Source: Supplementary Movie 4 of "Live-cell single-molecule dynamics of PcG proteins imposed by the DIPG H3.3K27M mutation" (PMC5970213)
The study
The authors track single molecules of Polycomb group proteins in the nuclei of living cells to measure how these proteins bind chromatin and search for their sites, and what a histone H3.3 mutation found in childhood brainstem tumours does to this.

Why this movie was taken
It is example raw data for Ezh2, the catalytic subunit of the complex PRC2, in wild-type mouse embryonic stem cells. The cells stably express HaloTag-Ezh2 at a low, uninduced level. A small fraction is labelled with the dye JF549, so that separate bright spots (shown in green) represent single HaloTag-Ezh2 molecules. Single panel; thin inclined laser sheet (HILO) illumination; 30 ms exposure per frame; 200 frames. No marker outlines the nucleus or the chromatin. The printed clock runs from 00:00 to 39:30 without units; it is probably seconds and hundredths (about 0.2 s per frame), but the paper does not say so. Scale bar 2 µm.

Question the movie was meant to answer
How do individual Ezh2 molecules behave over time in the nucleus of a living cell?

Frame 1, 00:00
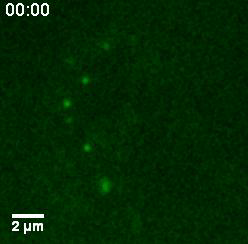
Ezh2 is the methyltransferase subunit of PRC2, which places methyl groups on lysine 27 of histone H3 and so helps keep developmental genes silent in embryonic stem cells. From other work, Ezh2 acts only when assembled with Eed and Suz12, and PRC2 alternates between diffusing through the nucleoplasm, touching chromatin briefly, and staying longer at target sites. This movie probes that cycle one molecule at a time: how long an Ezh2 molecule stays put, and how far it moves.

At this moment a handful of labelled Ezh2 molecules are resolved. Three form compact, bright spots, so each barely moved during the 30 ms exposure. A freely diffusing protein would cover roughly half a micrometre or more in that time and blur into the background, so these three are probably held on chromatin, though one frame cannot show how long. Several fainter spots may be molecules above or below the light sheet, or ones that moved during the exposure. The larger, elongated signal could be two neighbouring molecules, one in motion, or a small aggregate.

Most Ezh2 is unlabelled and therefore unseen, and without a nuclear or chromatin marker neither the nuclear edge nor the bound sites can be identified directly.

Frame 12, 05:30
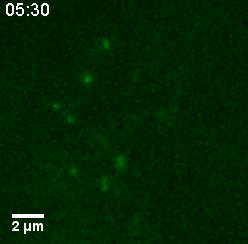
Ezh2 is behaving as a mixed population, some molecules held and others searching. Three keep their places within about 0.2 µm throughout, including one of the first compact spots and two fainter ones, as expected for chromatin-bound PRC2. Only one of the three spots I first called bound keeps its place: another is lost by 01:00, and the third shifts about 0.7 µm between 01:00 and 02:30, then settles. Its neighbours stay put, so this is not nuclear drift; it probably slid out of one contact into another, unless a second molecule replaced it.

Lower in the group, from 02:30 a signal shifts 0.3-0.7 µm in each frame, probably a molecule diffusing with brief contacts. Another appears for a single frame near the vanished spot's position. The large signal nearly doubles in brightness at 01:00-01:30, then falls to about half its starting level by 05:00 without disappearing. This fits several Ezh2 molecules arriving and leaving, or dyes bleaching, over a fixed, blurred source.

The clock advances 00:30 per frame and carries over at 60, so it is not seconds and hundredths; at 30 ms per frame, this interval would be only about 0.33 s, too short to measure stable residence.

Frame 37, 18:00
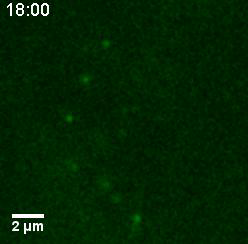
Ezh2 still divides into held and mobile molecules, and the holds now look longer. The three upper spots recur throughout, each within about 0.2 µm, which supports chromatin binding. If frames are 30 ms apart, this adds about 0.75 s, over a second in all: long for diffusion, but short of measuring their residence times. A neighbour of the lowest of these three is lost by 06:30, through unbinding, bleaching or leaving the sheet.

Beside the held molecules, a faint signal comes and goes at positions 0.5-1.5 µm apart, on the whole farther down the group with time but with reversals. It sharpens near 16:00. This fits one Ezh2 molecule searching with brief pauses, though several molecules could give the same series.

At the bottom, a compact spot appears within one frame at 15:00, over a faint haze, and stays in place through 18:00. So abrupt a start fits Ezh2 arriving and binding better than a slow drift of a bound molecule into focus.

The broad lower signal stays in one place within about 0.1 µm at nearly steady brightness, and is much wider than the held molecules. It is probably one or more immobile molecules out of focus.

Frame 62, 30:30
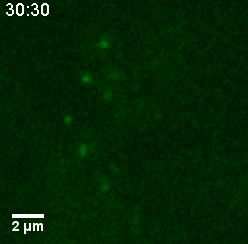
Ezh2 keeps turning over quickly at some sites and staying at others. The three upper molecules are still within about 0.15 µm of their 18:00 positions. If frames are 30 ms apart, their holds reach about 1.8 s, and since all three are still lit, their lengths remain unknown. The broad signal below them stays in one place throughout at steady brightness, probably immobile Ezh2 out of focus, perhaps more than one molecule.

Around it, contacts are brief. A bright spot at 19:00 and two flanking ones at 20:00 each last a single frame. A compact spot at 24:00 recurs within about 0.5 µm in most frames to 27:30 and is then lost. Fast departures beside lasting holds suggest short PRC2 sampling of chromatin, although single dyes can also bleach.

Near the middle held molecule, diffuse signal appears from about 26:30, and lower down an elongated spot is new at 30:30; both probably reflect moving Ezh2.

The bottom spot disappears within one frame at 20:00, leaving the haze that was there before it. With its equally abrupt start at 15:00, this fits one Ezh2 molecule bound for about 0.3 s, then lost by unbinding or bleaching, rather than a focus change.

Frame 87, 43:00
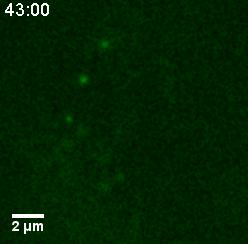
Ezh2 keeps its long holds while contacts around them come and go. The three upper molecules are still lit, and at 30 ms per frame their holds now reach about 2.6 s with no end seen. Each stays within about 0.1 µm over this interval, close to the scatter expected from locating a single dye, so chromatin carries them no measurable distance.

Below them, the elongated signal is gone by 31:00, and broad ones come and go over 2 µm away until 32:30. Compact spots at 33:30 and 38:00 are bright but last a single frame. A signal near 35:00-36:00 stays close to one place for about 0.1 s, as does another at 37:00-38:00. These fit passing molecules or very brief contacts, and cannot all be assigned to one molecule. Because the upper three have not bleached, departure seems likelier than bleaching for most of these losses, though three survivors are weak evidence.

From about 39:00 a faint compact spot recurs at one place in the lower group, probably a new hold. The broad signal beside it is present throughout but slowly weakening, which fits immobile Ezh2 out of focus that is bleaching or drifting away, and not repeated visits.

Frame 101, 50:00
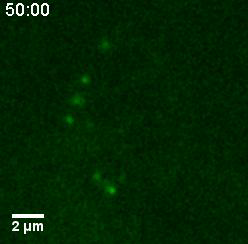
Ezh2 keeps its long holds while traffic around them increases. The three upper molecules remain lit within about 0.15 µm, bringing their holds to about 3 s if frames are 30 ms apart.

A faint, mostly broad signal wanders beside them from 45:30, overlaps the middle held molecule from 48:00 to 49:30, and ends between the middle and lowest ones. It is probably Ezh2 searching the nucleoplasm, though it may be more than one molecule, and the middle molecule holds its place as it passes. Farther down, a signal keeps one position from 45:00, dims near 47:30, is sharpest at 48:30 and is gone in the next frame: a contact of about 0.25 s, or repeated visits.

In the bottom group, compact spots flash at 47:30 and sharpen again at 49:30-50:00, about 0.8 µm apart, beside the fixed broad signal, which is present throughout. They are therefore extra molecules making short stops. A neighbouring spot moves in small steps of 0.1-0.3 µm, about 0.8 µm in all from 47:30 to 50:00. That is slower than free diffusion but faster than the holds. The faint spot beside them barely moves and is probably held.

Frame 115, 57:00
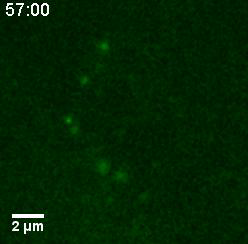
Ezh2 keeps its three long holds while a bright molecule settles for a time in the bottom group. The upper three molecules are still lit within about 0.1-0.2 µm, so their holds reach about 3.4 s if frames are 30 ms apart, again with no end seen.

Beside the lowest one, another Ezh2 signal moves within about 1 µm from 50:30 to 53:00, is absent at 53:30, and returns in the same neighbourhood at 54:00 and from 56:00 to 57:00. This could be one molecule repeatedly sampling nearby chromatin, or separate molecules passing by chance.

In the bottom group, the bright spot is gone by 51:00, and the slowly shifting one by 51:30. A bright molecule sharpens at 54:00 and stays within about 0.3 µm to 57:00, weak only at 56:00, so it is probably loosely held or rebinding. Below it, another is compact from 55:00 to 56:00 and gone by 56:30, a contact of about 0.1 s. The fainter neighbour recurs within about 0.2 µm, missing only at 54:30, and brightens at 56:00. That strengthens the case for a held molecule moving in and out of focus, although dye blinking or rebinding could explain the gap.

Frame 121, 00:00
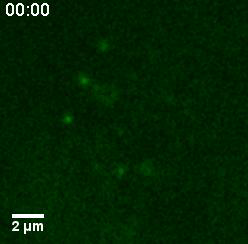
Ezh2 keeps its three long holds while mobile molecules pass close by. The clock has rolled over at 60:00, so the holds now reach about 3.6 s if frames are 30 ms apart, each within about 0.1 µm and with no end seen.

Beside the lowest held molecule, an Ezh2 signal closes in and brightens at 57:30, cannot be separated from it at 58:00, then appears on its other side, about 1.3 µm away, at 58:30. It broadens, and by 00:00 only diffuse signal remains, nearer the middle molecule. This fits one molecule slowing near chromatin and then diffusing off, though several could give the series. The held molecule does not shift, so nothing indicates displacement or exchange.

In the bottom group, one molecule stays within about 0.3 µm until 59:30, then nearly vanishes, a likely unbinding, bleaching or focus loss. A second signal ranges 0.5-1.2 µm from it and overlaps it at 58:30. That overlap is a projection and does not show the molecules binding each other.

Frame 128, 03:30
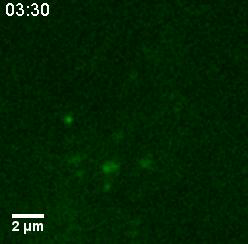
Two of the three long-held Ezh2 molecules leave their sites one frame apart. The uppermost is gone by 00:30 and the middle one by 01:00, each dropping to background in a single frame after holding its usual brightness. Each loss is followed by a faint, broader signal about 0.8 µm away, and neither site is reoccupied in the views to 03:30. This fits unbinding and diffusion away, but a passing molecule plus dye bleaching could look the same. At 30 ms per frame both holds lasted at least 3.6 s, a minimum because they began before the movie.

The lowest molecule stays sharp within about 0.1 µm, now near 3.8 s, so the whole field has not lost focus, though a local shift remains possible.

In the bottom group, traffic is busy. One signal keeps within about 0.3 µm from 00:30 to 02:00, missing at 01:00, while a second shifts up to 0.6 µm per frame beside it. From 02:30 they cannot be told apart, and at 03:30 two peaks lie about 0.5 µm apart, so two unresolved molecules are likelier than one in motion. A spot below them lasts only from 03:00 to 03:30, a possible brief contact.

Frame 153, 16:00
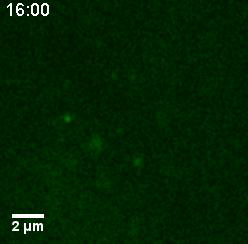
Ezh2 keeps one long hold while the bottom group loses its brightest member. The last of the three original molecules remains within about 0.15 µm, so its hold reaches about 4.6 s if frames are 30 ms apart. It drops by about a third in one frame at 16:00, back to its earlier brightness, through flicker or a slight focus change.

In the bottom group, a bright signal keeps roughly one place from 03:30 to 12:30, about half a second, and is gone by 13:30 through unbinding, bleaching or focus loss. From 07:00 to 09:00 it separates into two peaks 0.5-0.8 µm apart; the outer one then disappears, leaving a single compact spot about half as bright as the earlier peak. This makes two unresolved molecules the likeliest reading, one held and another visiting beside it.

A neighbouring Ezh2 signal, which shifted and faded until 10:00, reappears at 10:30 and is in almost the same place in every frame to 16:00, within about 0.1 µm from 12:00, a new chromatin contact. Below the group, a compact spot recurs from 07:30 to 09:00 and another flashes at 14:00 only, and the broad haze at 16:00 is probably a diffusing molecule.

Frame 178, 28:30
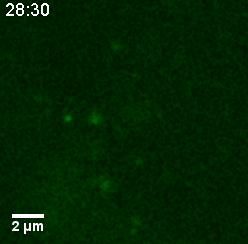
One Ezh2 molecule still holds its site while others repeatedly come up to it. The last of the three original molecules stays within about 0.1 µm and remains compact, so its hold reaches about 5.3 s if frames are 30 ms apart.

Around it, mobile signals pass from 18:30 onward. One closes in from 21:00, cannot be separated from it at 23:30 and 24:00, is sharp again 1 µm away at 24:30, and returns to within about 0.5 µm at 25:00-25:30. By 28:00-28:30 a broader signal lies 1.7 µm away. This fits one Ezh2 molecule that lingers near the same stretch of chromatin before moving on, though more than one is present at times, as at 20:30. The held molecule is not displaced.

The contact near the lower group recurs within about 0.1 µm in every frame to 28:30, about 1.1 s, which strengthens the case for chromatin binding; a second molecule stops about 0.6 µm beside it at 27:00-27:30. It is faint by 28:30, through defocus or approaching loss. Between these two sites, a signal at 20:00 is absent at 22:00, returns within about 0.15 µm at 24:30 and is lost by 25:30, which suggests repeated visits, rebinding or dye blinking.

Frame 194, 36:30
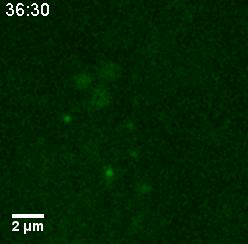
Ezh2 makes what looks like a new chromatin contact in the lower group while one long hold continues. From 28:30 to 31:30 a signal shifts around the site, mostly 0.5-0.7 µm away, broad at 28:30 and 31:00 and compact at 30:00, and by 31:30 lies within about 0.2 µm. At 32:00 a bright, compact molecule is there, and it stays within about 0.1 µm through 36:30, about 0.3 s if frames are 30 ms apart. This fits a searching molecule being captured, though a different one could have arrived. Other spots flash near it at 34:30 without moving it.

The last original molecule is still held, now near 5.8 s. A second signal is about 1.3 µm from it at 30:00 and 0.8 µm on another side at 32:30, then gone by 34:00, a passing visit that leaves the hold undisturbed.

The contact dating from 10:30 recurs, faintly, until 35:00, about 1.5 s. At 36:30 a spot lies about 0.5 µm away, probably after release and rebinding, or a second molecule. Three broad signals above the long-held molecule are probably mobile or out-of-focus Ezh2.

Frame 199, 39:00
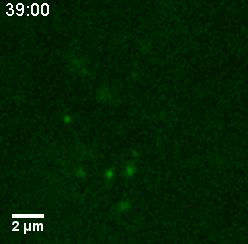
Ezh2 in the upper part of the group is searching while contacts accumulate below. Of the three broad signals above the long-held molecule, one probably gives the bright, wide signal about 1 µm from it at 37:00. That signal shifts about 0.65 µm in the next frame and is lost there by 38:00. This fits a diffusing molecule that passes without stopping, and the held molecule neither moves nor leaves. At 30 ms per frame its hold reaches about 5.9 s, still without a visible end.

In the lower group, the molecule that arrived at 32:00 keeps its place through 39:00, about 0.45 s, supporting capture on chromatin. A fainter one above it recurs within about 0.1 µm throughout, brightening at 38:30 and fading by 39:00. On one side, a weak spot appears at 38:00 and stays for three views, possibly a brief contact. On the other, a signal appears at 38:30 and brightens about 0.55 µm away at 39:00, probably a molecule still moving.

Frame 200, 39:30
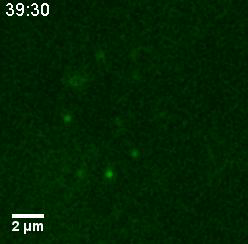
Ezh2 ends the movie as it began, with a few molecules held while others search. The last of the three original molecules is still compact in place, so it has held for the whole recording, about 6 s if frames are 30 ms apart. Both its arrival and its departure fall outside the movie, so its residence time is only a minimum.

In the lower group, the molecule captured at 32:00 also stays, about 0.5 s so far, and the weak spot beside it persists for a fourth view. The bright neighbour that I thought was moving is gone within one frame, and so is the broad signal below; both fit departure by diffusion, though bleaching is possible. The fainter molecule above brightens again without moving, which favours a focus change or dye flicker at a held site, although the lost neighbour, about 1.1 µm away, could have joined it.

In the upper part, diffuse signals are rearranged by up to about a micrometre in one frame, as expected for freely diffusing Ezh2.

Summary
Ezh2, the methyltransferase of PRC2, alternates between searching the nucleus and pausing, probably on chromatin. With 200 frames 30 ms apart, the movie lasts about 6 s; any delay between exposures would lengthen every time given here. The clock rolls over at 60:00.

Three Ezh2 molecules held their places from the first frame. The upper two were lost in single steps at 00:30 and 01:00 after rollover (about 3.6 s), by unbinding, bleaching or a local focus change. The third was still held at the final 39:30. Other contacts were shorter: about 0.3 s at the bottom from 15:00 to 19:30, about 1.5 s from 10:30 to 35:00 after rollover, and a molecule that arrived at 32:00 and stayed to the end (at least 0.5 s). Many spots lasted only a few frames. Broad signals shifted by up to about a micrometre, as expected of diffusing molecules. Frequent sampling with occasional long binding would probably let scarce PRC2 find and methylate its targets.

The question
The movie answers it partly. Individual Ezh2 molecules behave differently: some stay within about 0.2 µm for seconds, some stop briefly, and some keep moving. The frames at 00:00, 30:30, 00:00 after rollover and 39:30 show the long holds. The views from 57:30 to 00:00 and from 21:00 to 25:30 after rollover show mobile signals passing a held molecule, and 28:30 to 36:30 shows a probable capture. In the paper's companion movies, histone H2A often stays put for many frames while a freely mobile HaloTag-NLS almost never does, as reported before for the same cells (PMC5056789), which supports reading the long holds as chromatin binding.

Residence times and bound fractions remain unmeasured. The longest hold spans the whole recording; for the related Polycomb protein Cbx7, stable binding averaged about 7 s, measured with dark intervals to limit bleaching (PMC5056789). Here bleaching can mimic departure, and crowded mobile signals blur identity. Without a chromatin marker, binding is inferred from immobility. One wild-type recording says nothing about H3.3K27M.

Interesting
First, two long-held molecules about 2.5 µm apart disappeared one frame apart, while the third stayed. This could be chance, local movement out of the light sheet, or a shared release signal. I favour one of the first two, with low confidence. Departure times from many cells, with labelled histone H2B tracking chromatin motion, would test it.

Second, bright molecules stopped in turn within about 0.8 µm in the lower group: from 54:00 to 59:30, from 03:30 to 12:30 after rollover, and from 32:00 to the end. Ezh2 may revisit target-rich chromatin, one molecule may keep returning, or crowding may produce this by chance. Confidence is low to moderate. Co-imaging a Polycomb-domain marker, volumetric tracking and comparison with randomised positions would separate these.

Third, from 47:30 to 51:00 one molecule in the bottom group moved about 1 µm in small steps, mostly 0.1-0.3 µm, slower than free diffusion and faster than the holds. It may be hopping between weak contacts or moving through dense chromatin, or two molecules may have been seen in turn. Confidence is low to moderate. Step sizes from many tracks, compared with H2A and NLS, would show whether Ezh2 has a distinct intermediate state.

